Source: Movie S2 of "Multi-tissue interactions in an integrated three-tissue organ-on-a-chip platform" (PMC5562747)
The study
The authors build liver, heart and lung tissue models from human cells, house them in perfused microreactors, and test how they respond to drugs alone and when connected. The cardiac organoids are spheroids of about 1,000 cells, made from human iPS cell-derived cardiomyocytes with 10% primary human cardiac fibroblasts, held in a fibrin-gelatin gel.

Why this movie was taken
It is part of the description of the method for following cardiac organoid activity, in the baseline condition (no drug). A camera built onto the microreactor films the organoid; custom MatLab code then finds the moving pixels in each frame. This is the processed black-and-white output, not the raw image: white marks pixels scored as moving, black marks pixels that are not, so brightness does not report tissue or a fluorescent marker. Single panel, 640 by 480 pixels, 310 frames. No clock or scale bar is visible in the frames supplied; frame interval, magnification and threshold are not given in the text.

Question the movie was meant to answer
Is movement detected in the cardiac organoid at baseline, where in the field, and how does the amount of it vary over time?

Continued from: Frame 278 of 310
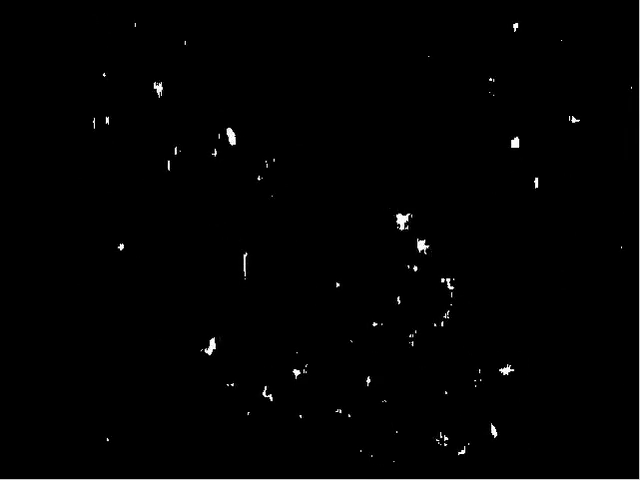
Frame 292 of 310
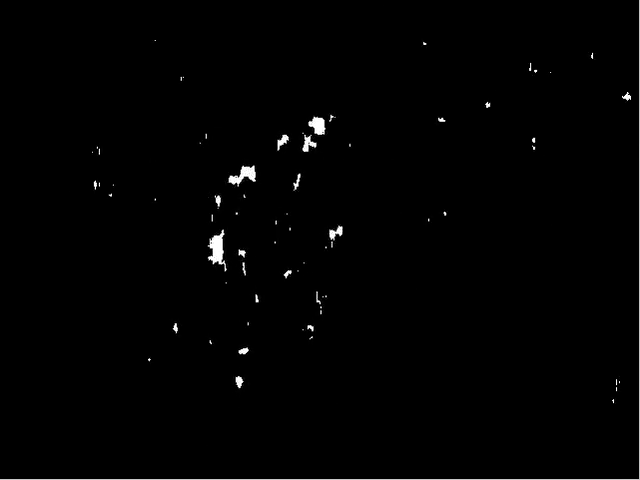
The organoid contracts a seventh time and is still finishing that beat. The right flank and lower corners surge between frames 278 and 280, about 43 frames after the sixth onset, while the left shows little beyond its streak. All six intervals now average about 42 frames, so my reading of steadily faster pacing looks wrong: one dominant pacemaker varying by a few frames fits better.

The active upper right-flank sites enlarge directly into the surge, as early shortening would predict, but the same high-contrast edges would score any displacement. A build-up there has preceded every beat, so it is a regular part of late rest even if its cause is unresolved.

The left flank joins at 283 and dominates by 287, with the inner curve returning by 290. Its peak displaced area is the smallest yet, about 40% of the first beat's, whereas the right flank's is close to its first value. The left side may therefore shorten less than before, or have drifted against the threshold. The upper-edge patch again creeps inward, between 280 and 290, without a visible return. Left-side tissue may still be pulling on relaxing tissue opposite, although a shifting thresholded patch cannot prove direction.

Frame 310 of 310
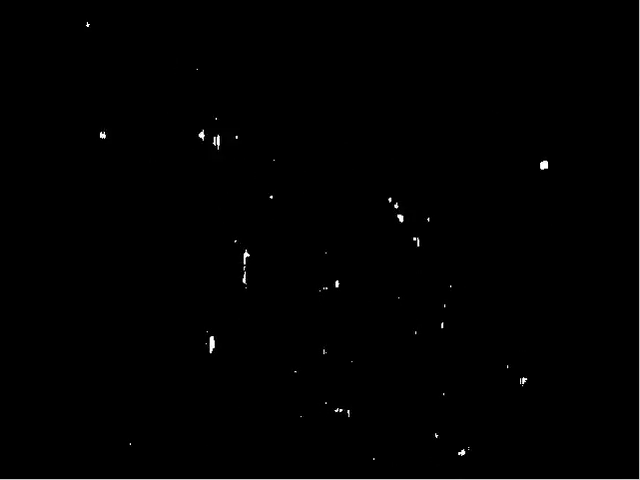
The organoid finishes its seventh beat and returns to rest, probably as its cardiomyocytes clear calcium and cross-bridges detach. The left-hand arc and inner curve collapse between frames 292 and 295, leaving small remnants that fade by 301. Movement lasts about 14 frames, so the contraction–relaxation time stays stable at this sampling. The upper-edge patch disappears without a visible return path, so its inward creep leaves late shortening and recoil unresolved.

The left-flank streak then stays fixed. Upper right-flank sites return weakly by 304 and strengthen at 307, about 27 frames after onset, more weakly than in earlier rests. Their repeated return at this phase favours a cycle-linked change such as slow settling, but edge flicker remains possible; specks outside the tissue carry no information, since they simply alternate between frames.

The recording ends before the next expected beat, near frames 319–327. Seven beats, averaging 42 frames apart, therefore support spontaneous, fairly regular baseline activity, with coordinated movement filling about a third of each cycle. Without a frame interval, this gives no beats per minute, and displaced area does not measure force.

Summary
The cardiac organoid paces itself and contracts as a unit. In cardiomyocytes generally, pacemaker depolarisation spreads through gap junctions, calcium entry and release drive cross-bridges, and calcium clearance lets the tissue relax while matrix and gel recoil. This movie shows only the resulting displacement. After start-up artefacts in the first frames, the organoid made seven coordinated movements, beginning at frames 28, 75, 118, 157, 197, 237 and 280. Each lasted 12–14 frames and was followed by roughly 26–34 frames of near rest, as at 96, 174 and 310. Each ran in the same order: the right flank and lower end dominated early and quieted within 3–5 frames, then the left flank, and finally an inner curve. A related study read such a sequence as a beat propagating across the organoid (PMC5618030); uneven attachment, thickness or relaxation seems likelier than slow conduction, but the frame interval needed to decide is missing. In every rest, weak displacement returned along the right flank and lower right and grew toward the next beat, while specks outside the tissue did not. Slow settling in the gel or early shortening could cause it, with some edge flicker.

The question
Yes, movement is detected at baseline. The movie answers this clearly, because seven coordinated bursts stand out from rest. Frame 239 shows where: both flanks, the lower corners and parts of the upper edge, leaving much of the centre unscored. That is probably the organoid's boundary, but no raw image of this recording confirms its outline, and a silent centre may simply lack contrast. The amount rises abruptly from a few tenths of a percent of the field or less to between 1.6 and 2.5%, falls within about 5 frames to a shoulder carried by the left flank, returns to rest after 12–14 frames, and recurs every 39–47 frames, on average 42. If white marks tissue out of place relative to a resting reference, as in the related method, the rise is shortening and the fall is relaxation. The unbroken marking through each beat supports this, although the fading start-up burst is not explained by a fixed reference. No beat rate can be given without the frame interval, and displaced area does not measure force.

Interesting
1. Beat intervals drift rather than stay fixed: 47, 43, 39, 40, 40 and 43 frames, a variation of about 7%. Undrugged iPS-derived cardiomyocyte clusters averaged about 3% (PMC6773847), so temperature settling or uneven frame timing may add to ordinary pacemaker variability. I am sure of the variation but not of a trend; longer, timestamped recordings with temperature control would test it.

2. Every beat passes from right to left, and the left moves last. In the study's unprocessed baseline movie (Movie S1), which may show another organoid, opposite sides reach peak displacement almost together, so the handover is not a general feature. It could reveal uneven anchoring, late-relaxing tissue, poor coupling or the detector. I am confident in the order, not the cause. Raw-video optical flow, simultaneous calcium or voltage imaging, and freeing or rotating the organoid would test these.

3. The left flank's peak displaced area falls at every beat, to about 40% of its first value by the seventh, while the right flank dips in beats five and six and then nearly recovers. This may mean local weakening, changed attachment or drift against the threshold. I am sure of the decline, not the cause; regional displacement measurements on the raw video and repeat recordings would distinguish these.

4. The right flank is nearly silent just after each beat and then regains displacement through rest. Movie S1 also keeps settling slowly between beats, which makes slow mechanical settling plausible here. I am confident in the pattern; tracking edges in the raw video of this recording would show its direction.

